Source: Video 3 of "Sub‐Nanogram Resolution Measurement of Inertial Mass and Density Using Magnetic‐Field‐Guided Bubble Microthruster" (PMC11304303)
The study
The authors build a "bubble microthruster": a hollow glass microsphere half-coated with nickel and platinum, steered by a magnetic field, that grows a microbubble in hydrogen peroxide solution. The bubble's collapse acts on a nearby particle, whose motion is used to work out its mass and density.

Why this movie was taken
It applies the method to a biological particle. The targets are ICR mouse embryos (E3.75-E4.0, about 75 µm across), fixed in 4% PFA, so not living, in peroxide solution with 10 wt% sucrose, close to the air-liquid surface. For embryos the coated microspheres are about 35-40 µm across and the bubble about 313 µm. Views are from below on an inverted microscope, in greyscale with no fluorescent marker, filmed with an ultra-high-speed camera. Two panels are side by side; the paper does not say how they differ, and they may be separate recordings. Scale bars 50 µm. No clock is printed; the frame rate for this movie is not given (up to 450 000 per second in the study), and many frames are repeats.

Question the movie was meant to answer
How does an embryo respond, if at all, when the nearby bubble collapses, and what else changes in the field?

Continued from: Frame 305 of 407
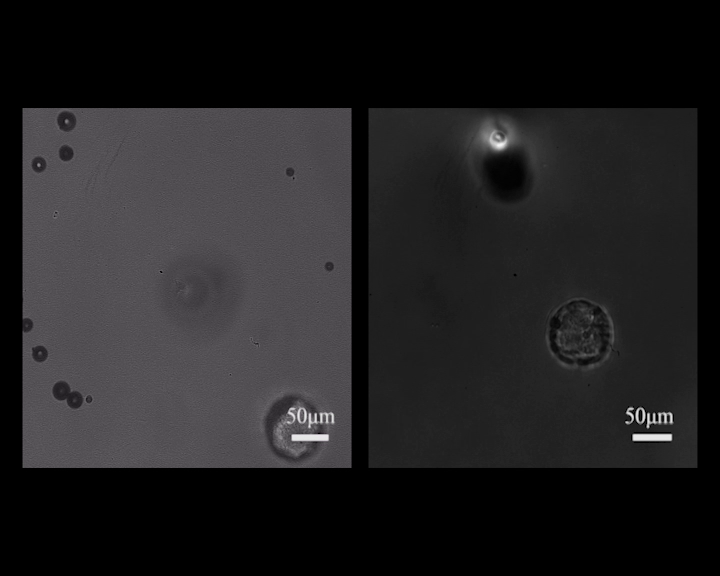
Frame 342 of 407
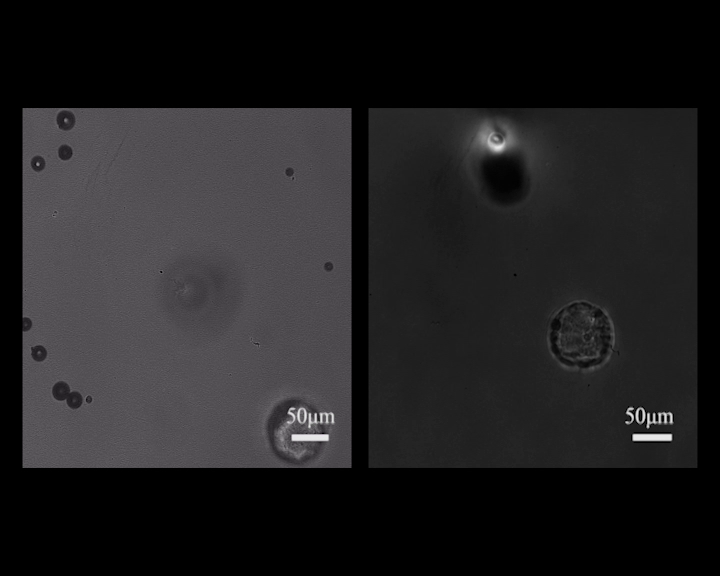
The left panel's fixed embryo has nearly stopped. It creeps only about 4-5 µm further from the old bubble site, less than in the previous interval, and its outline does not change. This fits a bulk flow that viscosity is steadily draining. The small round bodies on both sides of that site shift by about 1 µm at most, mostly in one shared direction, so any remaining current there is weak and no longer radial. The central annulus neither drifts nor fades, which further favours an out-of-focus fixed feature over a wave.

In the right panel, the embryo moves another 2-3 µm with the same round outline and internal arrangement, so it still travels as a passive, nearly rigid body. The dark oval and its bright ring shift together by about 2-3 µm, now partly toward the embryo. Their shared motion suggests that they are physically linked, perhaps a defocused microsphere with residual gas. The collapse has left no visible lasting deformation in either embryo.

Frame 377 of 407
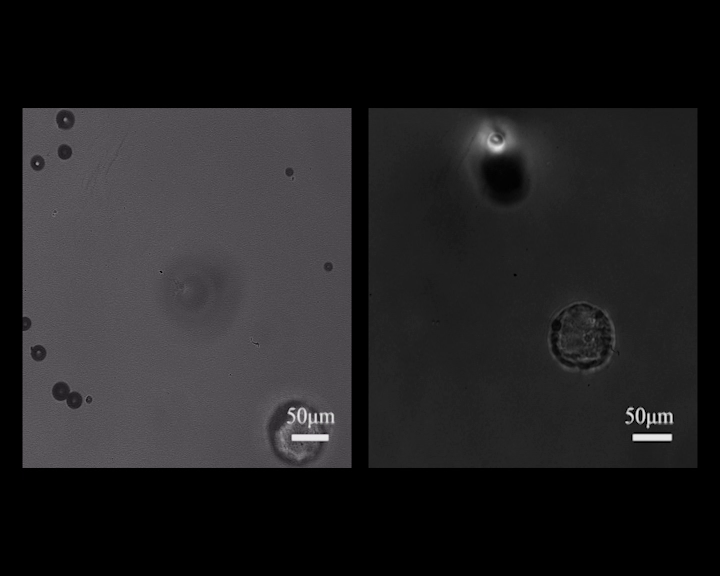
The left panel's fixed embryo has almost come to rest. It creeps only about 2-3 µm further from the old bubble site and keeps its outline, while the small round bodies shift by 1 µm at most. Over similarly long intervals its advance has roughly halved each time, about the exponential slowing expected of a body under viscous drag.

My earlier claim that the embryo's own momentum should be damped quickly was too strong. For a body this size in a watery liquid I estimate damping over a few tenths of a millisecond, comparable with a capillary-driven bubble collapse. Inertial coasting may therefore contribute alongside carriage by flow. That matters because inertia carries the mass information, but without a clock the two cannot be separated.

In the right panel, the embryo moves about 1-2 µm, still round, and the dark oval stays within about 2 µm of its place. Neither fixed embryo shows visible lasting deformation.

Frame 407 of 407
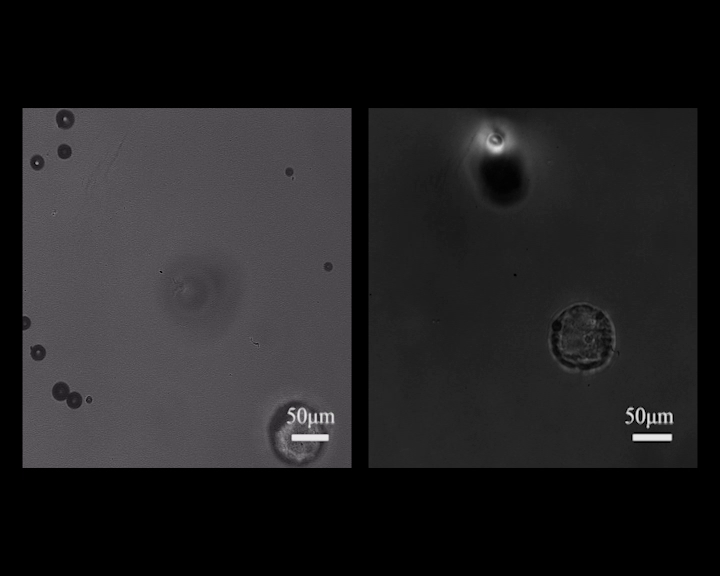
Both fixed embryos have now nearly stopped, so the collapse has almost run its mechanical course. The left and right embryos each creep by only about 1 µm, and the small round bodies and the dark oval hold their places within much the same limit. Viscosity has probably dissipated nearly all the motion.

Summed over the earlier intervals, the left embryo was first drawn inward by roughly 7 µm and then carried outward by about 60 µm, starting once the bubble had vanished. Collapsing bubbles are likewise reported to pull a catalytic micromotor back briefly and then drive it away, which has been attributed to a jet [PMC10384430]; no jet is resolved here. The right embryo was drawn about 8 µm toward the bubble site, then moved back and sideways by about 11 µm. Differences in distance, depth or collapse geometry could explain that gap, so it does not by itself mean different masses.

Both embryos end with a continuous outline and a granular interior. That fits passive, nearly rigid motion of crosslinked tissue, but says nothing about finer damage or how a living embryo would respond.

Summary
Each embryo is a fixed mouse blastocyst-stage embryo, a passive body whose crosslinked cells can no longer pump or contract. Platinum on a microsphere splits peroxide, and the oxygen feeds a bubble whose collapse sets liquid moving. No clock is available, so times are frame numbers. The left panel shows a new image about every 3 frames and the right about every 7-8, so each has its own time base and frame numbers should not be matched between them.

In the left panel, the bubble was intact at 129, and its dark outline shrank abruptly by 148. The embryo drifted roughly 7 µm inward by about 153, then stalled. From about 162, once the bubble had vanished, it moved outward, before a central ring formed at 177 and a probable capillary wave crossed it by 194-209. A tapered cap on its near side was lost by 177. It travelled about 60 µm outward altogether, slowing from 270 and almost stopping by 377-407.

In the right panel, the bubble was intact until 128, with a probable microsphere at its rim, and collapsed toward that body from 129. Surface waves crossed the embryo with little displacement. It then moved about 8 µm toward the old bubble site, mostly from 194 to 233, and later about 11 µm back and sideways. Both embryos probably followed bulk flow, residual momentum or both, until viscosity slowed them.

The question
Partly answered. The left embryo clearly responds: it moves inward during collapse (137-152), then outward (162-377), at first steadily and later with slowing motion. The right embryo responds less and later, with a small approach and return. Neither is visibly deformed at 407, but brief deformation at 148-177 cannot be separated from refraction or a pinned meniscus. Around them, the interface collapses, waves spread, and small round bodies move outward before stopping, while the right panel's microsphere reappears beside a persistent dark oval. Mass or density cannot be derived here without a clock, embryo depth and liquid flow. The panels' different time bases fit separate recordings but do not prove it, and living embryos were not tested.

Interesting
1. The left embryo's tapered cap (152-177) may be a meniscus caught on its surface or briefly stretched trophectoderm. I favour the meniscus, with moderate confidence, although the whole embryo was already moving outward as the cap was lost. Side-view imaging, membrane labelling and a rigid bead of equal size would separate these; staining for cell junctions and membrane breaks afterward would reveal finer damage.

2. The right embryo's small edge body is drawn up to about 10 µm toward the bubble site ahead of the embryo, standing clear of it at 184-194, then returns and appears within its outline by 407. It is at most loosely attached. It could be a polar body, an extruded cell, debris or a microsphere, sliding over the embryo or carried as the embryo rolls. Confidence is low. DNA and membrane staining with depth imaging would identify it.

3. Neither embryo shows a distinct zona pellucida or blastocoel. They may be zona-free or hatched, with cavities collapsed by handling, fixation or sucrose, or these features may simply lack contrast. Confidence is low, but either would affect the measured mass, density or drag. Confocal imaging before and after transfer, and measurements with the zona kept or removed, would test this.

